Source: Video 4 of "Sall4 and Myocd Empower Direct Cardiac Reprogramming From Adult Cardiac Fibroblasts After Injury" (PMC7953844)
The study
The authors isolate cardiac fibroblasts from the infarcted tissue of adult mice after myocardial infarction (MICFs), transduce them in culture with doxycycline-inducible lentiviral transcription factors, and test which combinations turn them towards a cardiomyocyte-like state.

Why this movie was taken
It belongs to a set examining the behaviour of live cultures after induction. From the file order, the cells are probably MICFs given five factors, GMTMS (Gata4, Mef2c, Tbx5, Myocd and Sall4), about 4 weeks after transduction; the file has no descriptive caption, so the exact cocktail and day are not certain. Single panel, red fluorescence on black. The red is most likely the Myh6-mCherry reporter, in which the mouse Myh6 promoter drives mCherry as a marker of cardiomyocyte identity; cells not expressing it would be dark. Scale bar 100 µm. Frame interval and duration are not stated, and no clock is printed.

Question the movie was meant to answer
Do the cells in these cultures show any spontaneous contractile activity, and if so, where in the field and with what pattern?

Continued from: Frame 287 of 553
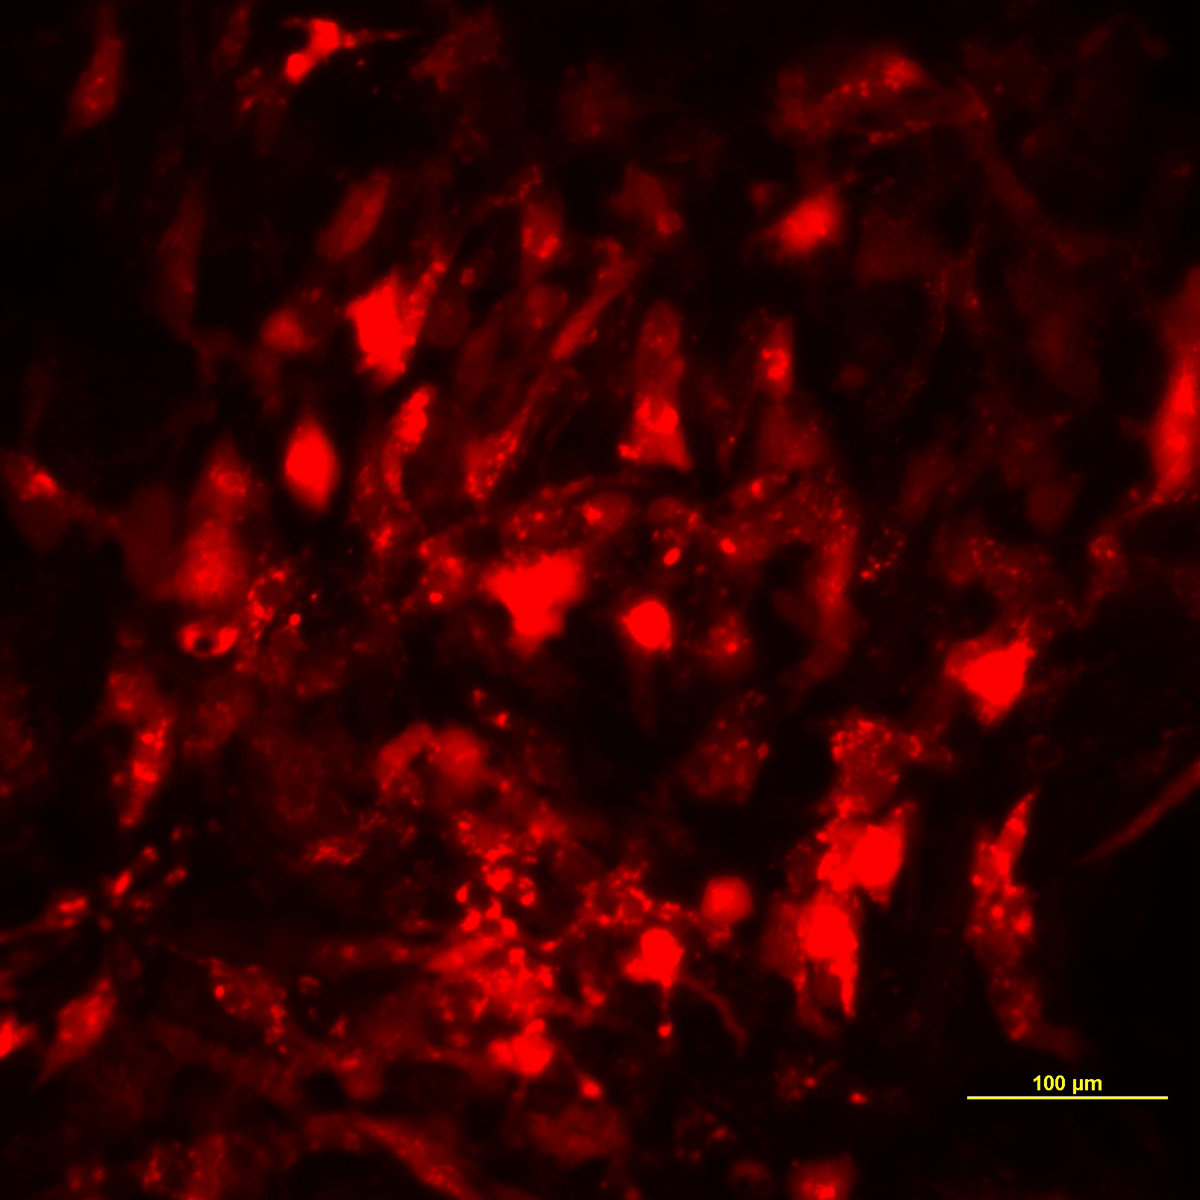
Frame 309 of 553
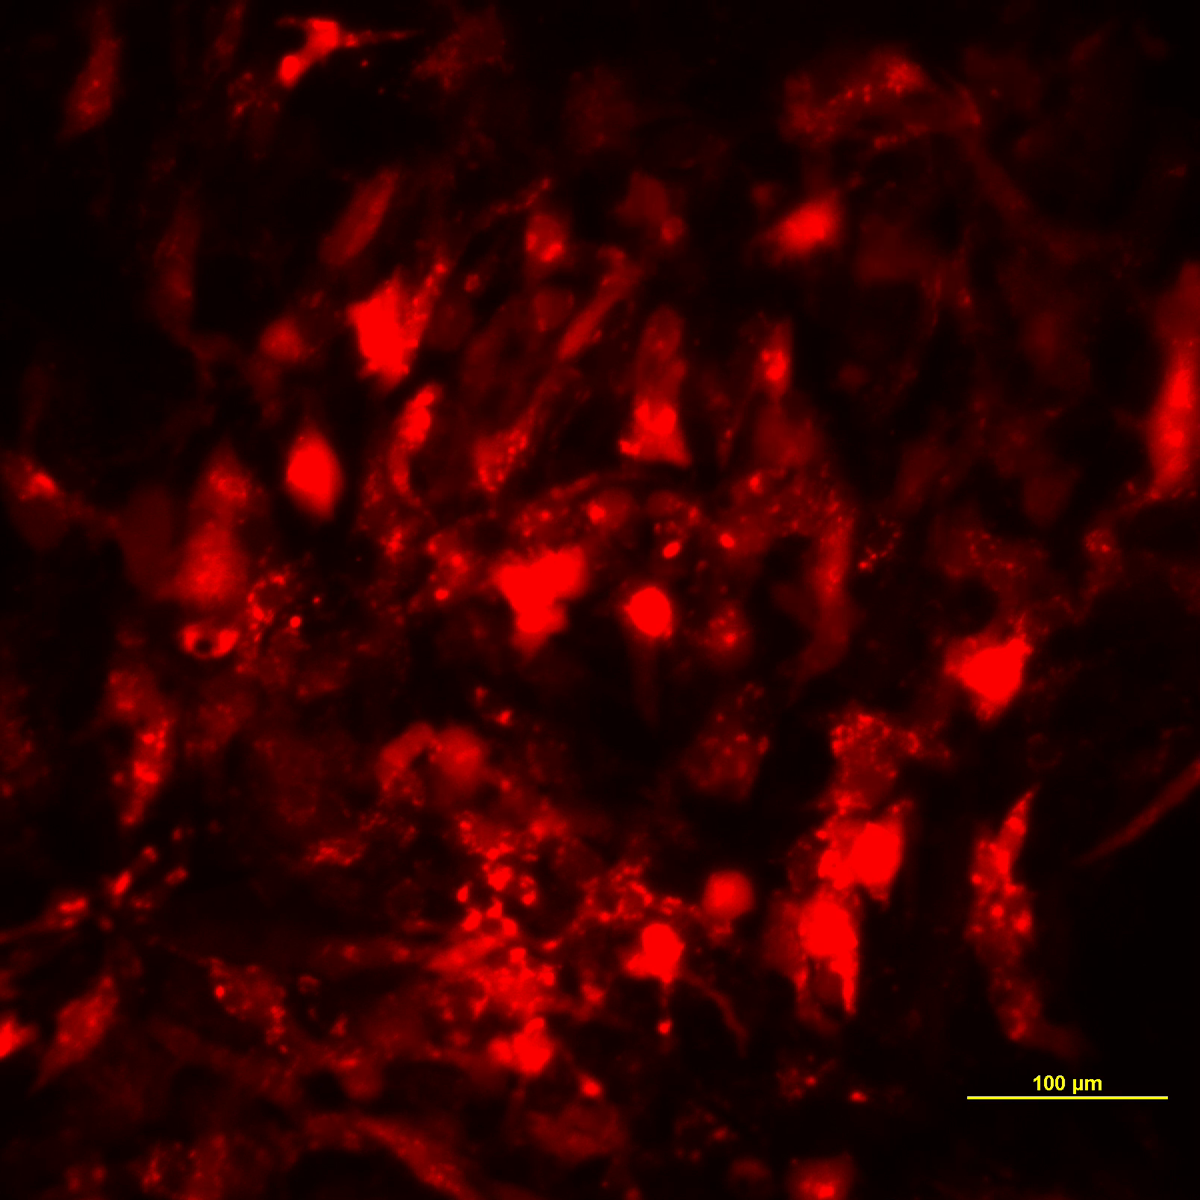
The fifth contraction moves from the upper left through the upper middle to the upper right and centre. By frame 296 the upper-middle tissue shortens by about 4% and pulls the upper-right bright cell about 3 µm inward and 4 µm up. By frame 306 the focus is at the upper right and centre (about 5-7%): that cell drops about 6 µm, the round central cell rises about 5 µm, and the right-edge cell ends about 2 µm further in and 3 µm higher.

The opposed movement of the upper-right and round cells means that tissue between them is shortening now. It marks the middle of a beat, since the upper left began earlier. The bright cells near the focus keep their outlines while they move, so they may be passengers and the shortening cells may be among the dim ones. Lower-middle cells shift only 2-3 µm and lower-left cells hardly move, because the contraction has not reached them.

Beats have opened roughly every 55-90 frames. Such moderate regularity fits slow automatic activity or a wave that keeps finding a path back to its start, but neither voltage nor calcium is measured.

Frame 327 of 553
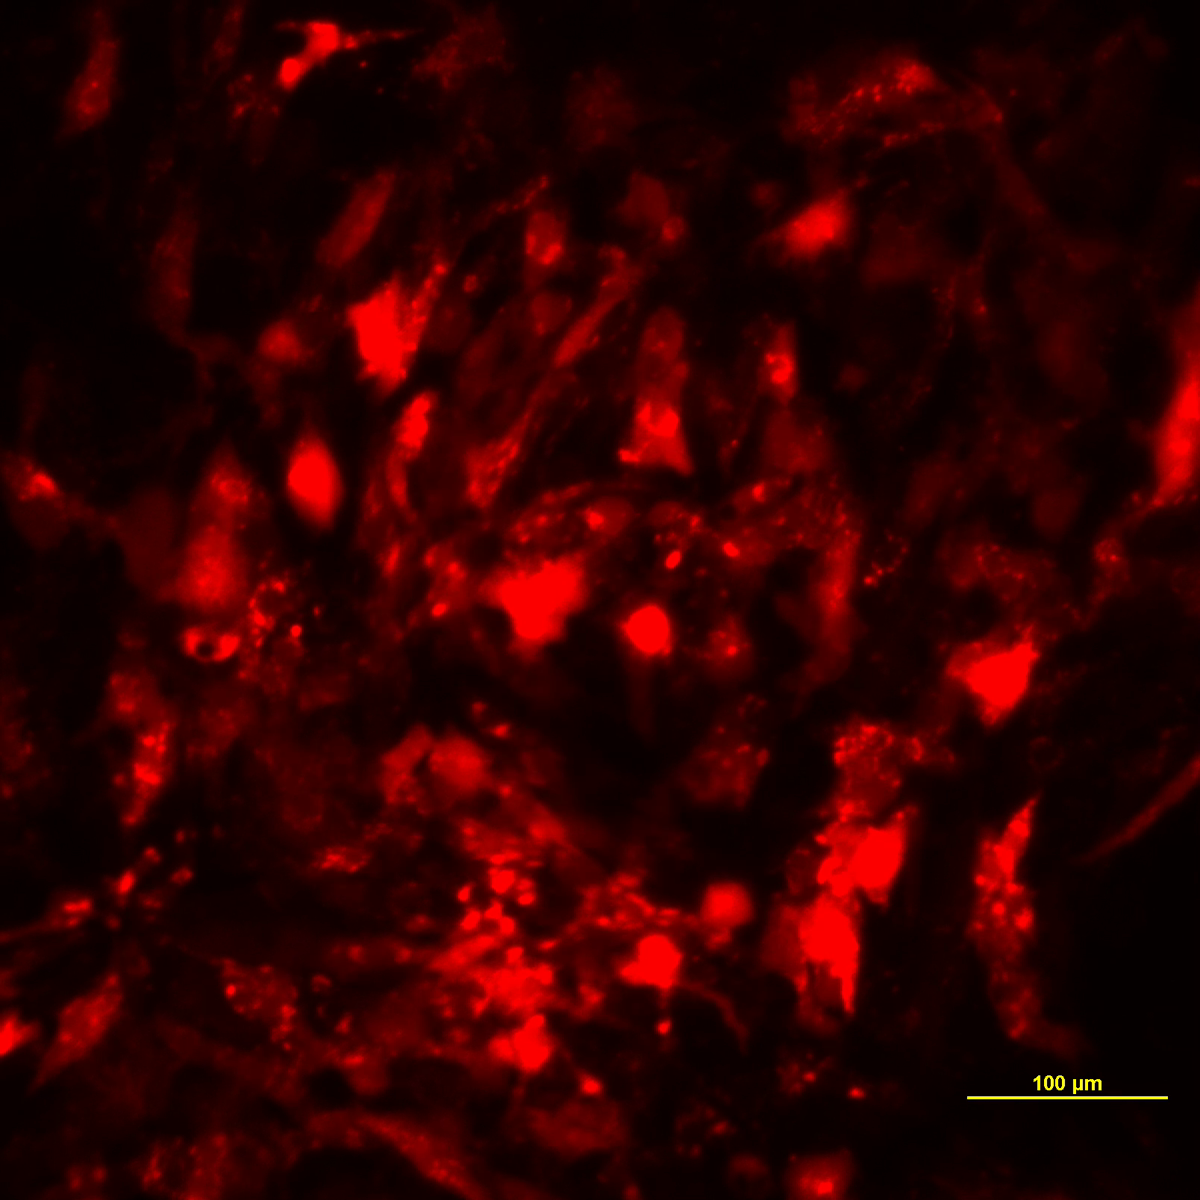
The fifth contraction passes into the lower right and then the lower tissue, by the same path as before. By frame 315 shortening is strongest in the lower right (about 5%), with the centre and upper right still short by about 3%. The lower-middle cells move about 4 µm right and 2 µm up, the right-edge cell drops about 5 µm, and the round central cell falls about 5 µm as the pull from above weakens. By frame 324 the focus lies left of the lower-middle cells (about 5%). Those cells swing about 5 µm left and 6 µm down, the round cell drops another 4 µm, the left oval cell sags about 3 µm, and lower-left cells shift about 2 µm toward the focus.

Upper release alone should simply let the lower cells return. Instead they go first right and up, then left and down beyond rest, as expected if contractile tissue on either side of them shortens in turn.

Near-identical images between jumps show that the view refreshes only about every nine frames. The speed of shortening is therefore uncertain and faster events could be missed, so the spacing of beats is a provisional guide to their true rhythm.

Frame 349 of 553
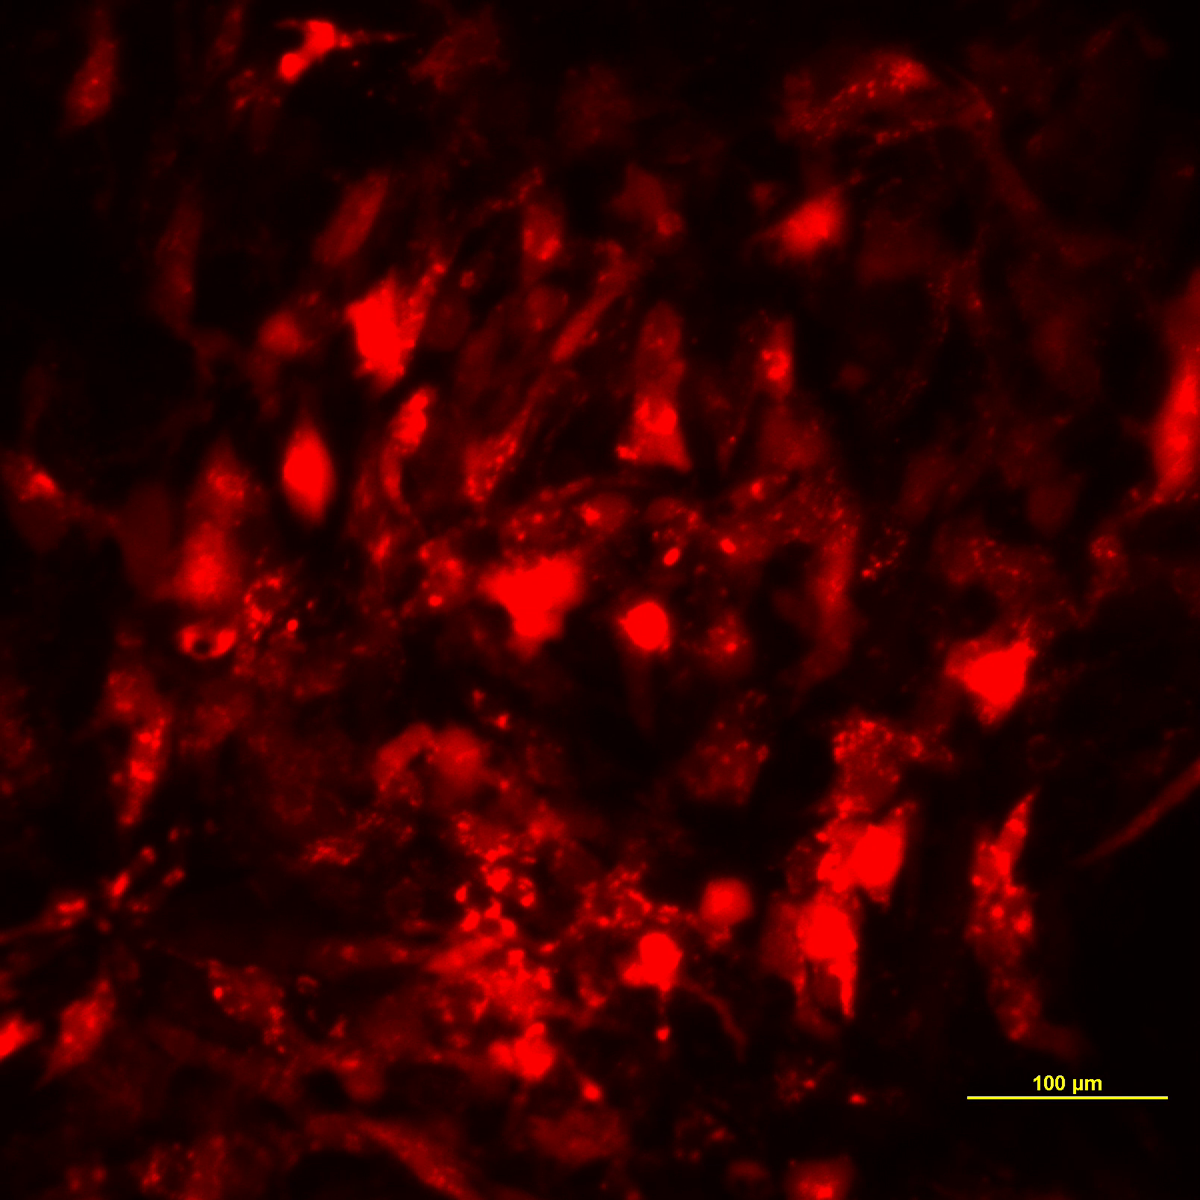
The fifth contraction ends in the left part of the layer, and a sixth is probably already starting. Around frame 333 tissue below and left of the large central bright cell shortens by about 4%, and the left oval cell sags about 4 µm. At the same time the granular cluster and the paired cells above it become sharp again, probably because the layer there flattens back into focus; reporter level would not change so quickly.

By frame 343 most cells lie within about 3 µm of rest. The round central cell and the large bright cell beside it shift about 2 µm up as the late downward pull eases, while the lowest bright cell of the granular cluster settles about 4 µm down. The upper-right bright cell moves 2-3 µm at most.

The oval cell behaves differently: it rises about 8 µm in one step and ends about 3 µm above rest, while upper-left tissue is already shortened by about 4%. Earlier beats opened this way, so I read it as the first sign of a sixth beat rather than slow recoil. If so, activation restarts almost as soon as the previous contraction fades.

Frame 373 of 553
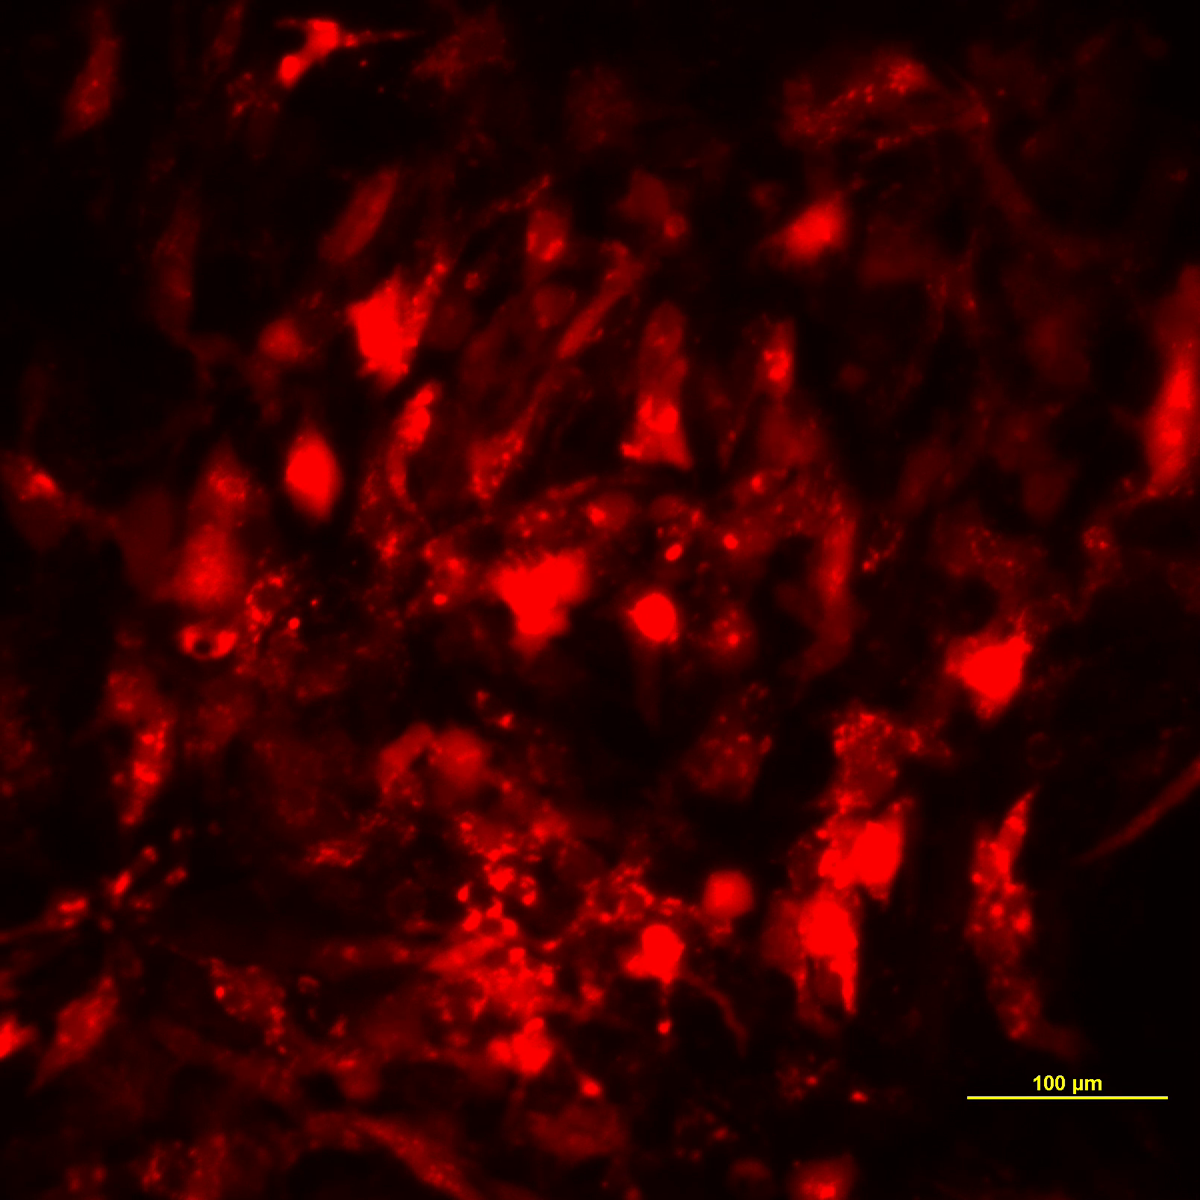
A sixth contraction sweeps across the upper layer to the right. By frame 352 the upper-left tissue is shortened by about 6%: the upper-right bright cell is drawn about 4 µm inward and 3 µm up, and the left oval cell rises another 2 µm. By frame 361 the focus has moved to the upper middle and upper right (about 4-5%). By frame 370 it is at the upper right (about 7%), with the centre shortening by about 3%: the upper-right cell swings about 4 µm outward and 5 µm down, and the right-edge cell ends about 4 µm further in and 4 µm higher than at frame 349. The round central cell reaches about 4 µm up and to the right, and the lower-middle cells have risen about 4 µm.

These rises point toward the shortening upper tissue, so they are part of the pull and not recovery from the previous beat. The round cell makes its opposed movement in smaller steps this time because the images catch the beat at different moments. The same order of regions in six beats supports one activation path through connected cells, driven by calcium-triggered myosin if these cells work like cardiomyocytes; calcium is not measured. Lower-left cells again barely move.

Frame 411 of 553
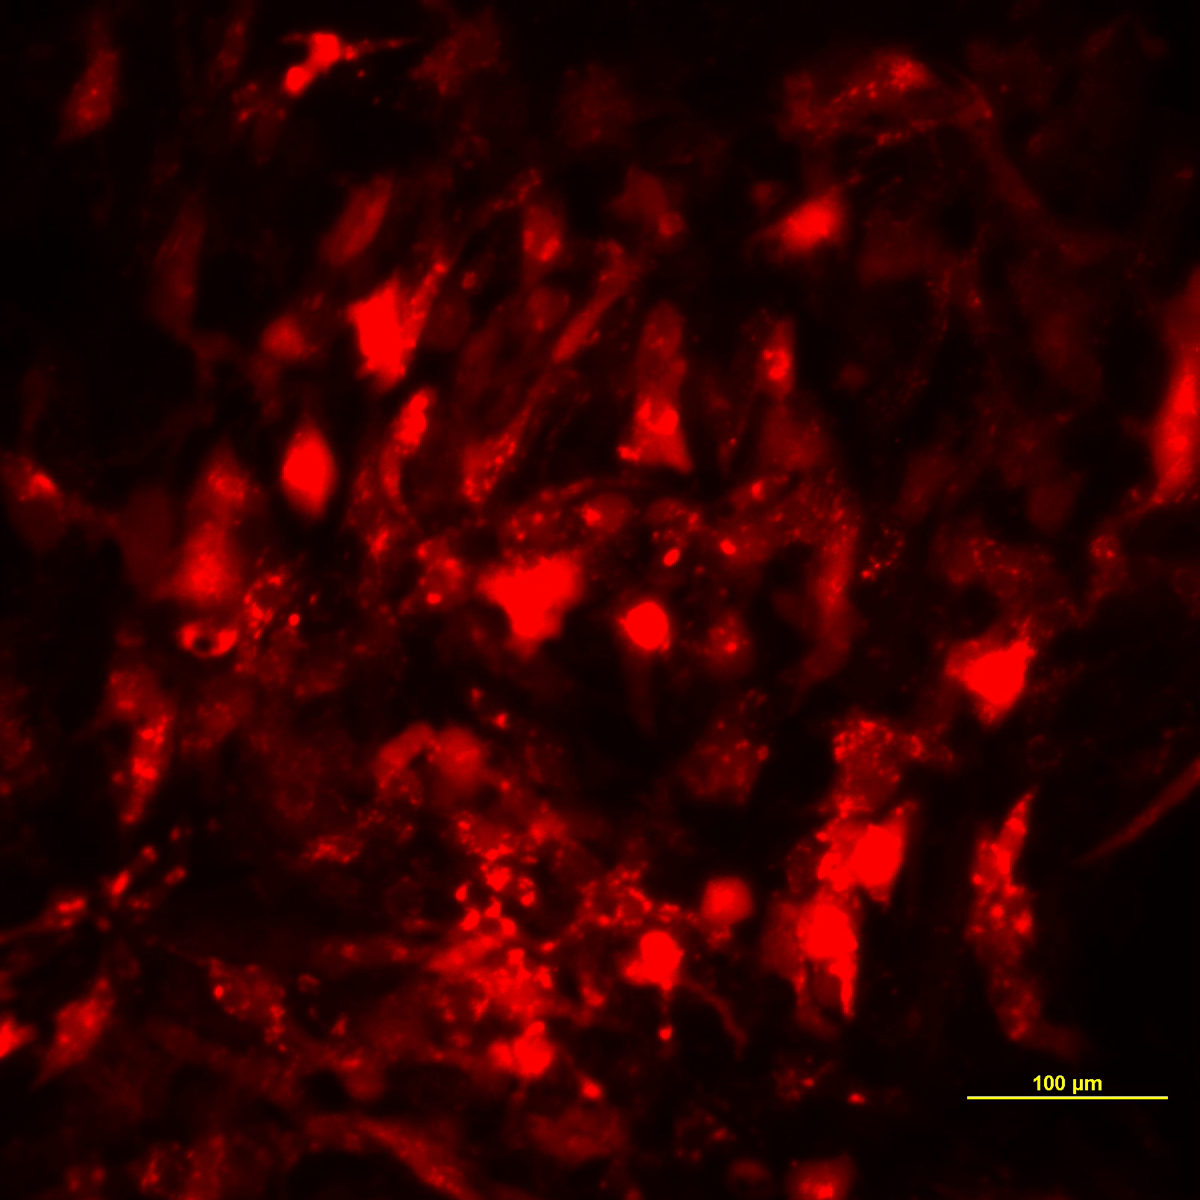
The sixth contraction continues into the lower right and lower tissue, and a seventh follows it with almost no rest. By frame 380 the lower right shortens by about 5% and the centre by about 3%: lower-middle cells move about 4 µm right, the right-edge cell drops about 8 µm, and the upper-right bright cell drops about 2 µm more. By frame 389 the tissue left of the lower-middle cells shortens by about 7%. Those cells swing about 6-7 µm left and 4-5 µm down, the round central cell moves about 4 µm left and down, the left oval cell drops about 5 µm, and lower-left cells shift about 2-3 µm toward the focus. Local shortening is as strong as in other beats, so this one is complete.

By frame 398 a shortening of about 4% remains below and left of the large central bright cell. By frame 407 the upper-left tissue shortens by about 7% and the oval cell jumps about 8 µm up to lie 3-4 µm above rest. The seventh beat thus opens one image after the last trace of the sixth, about 60 frames after that beat opened. So short an interval would suit a wave circling back to its start, but a nearby automatic source would look the same without voltage or calcium imaging.

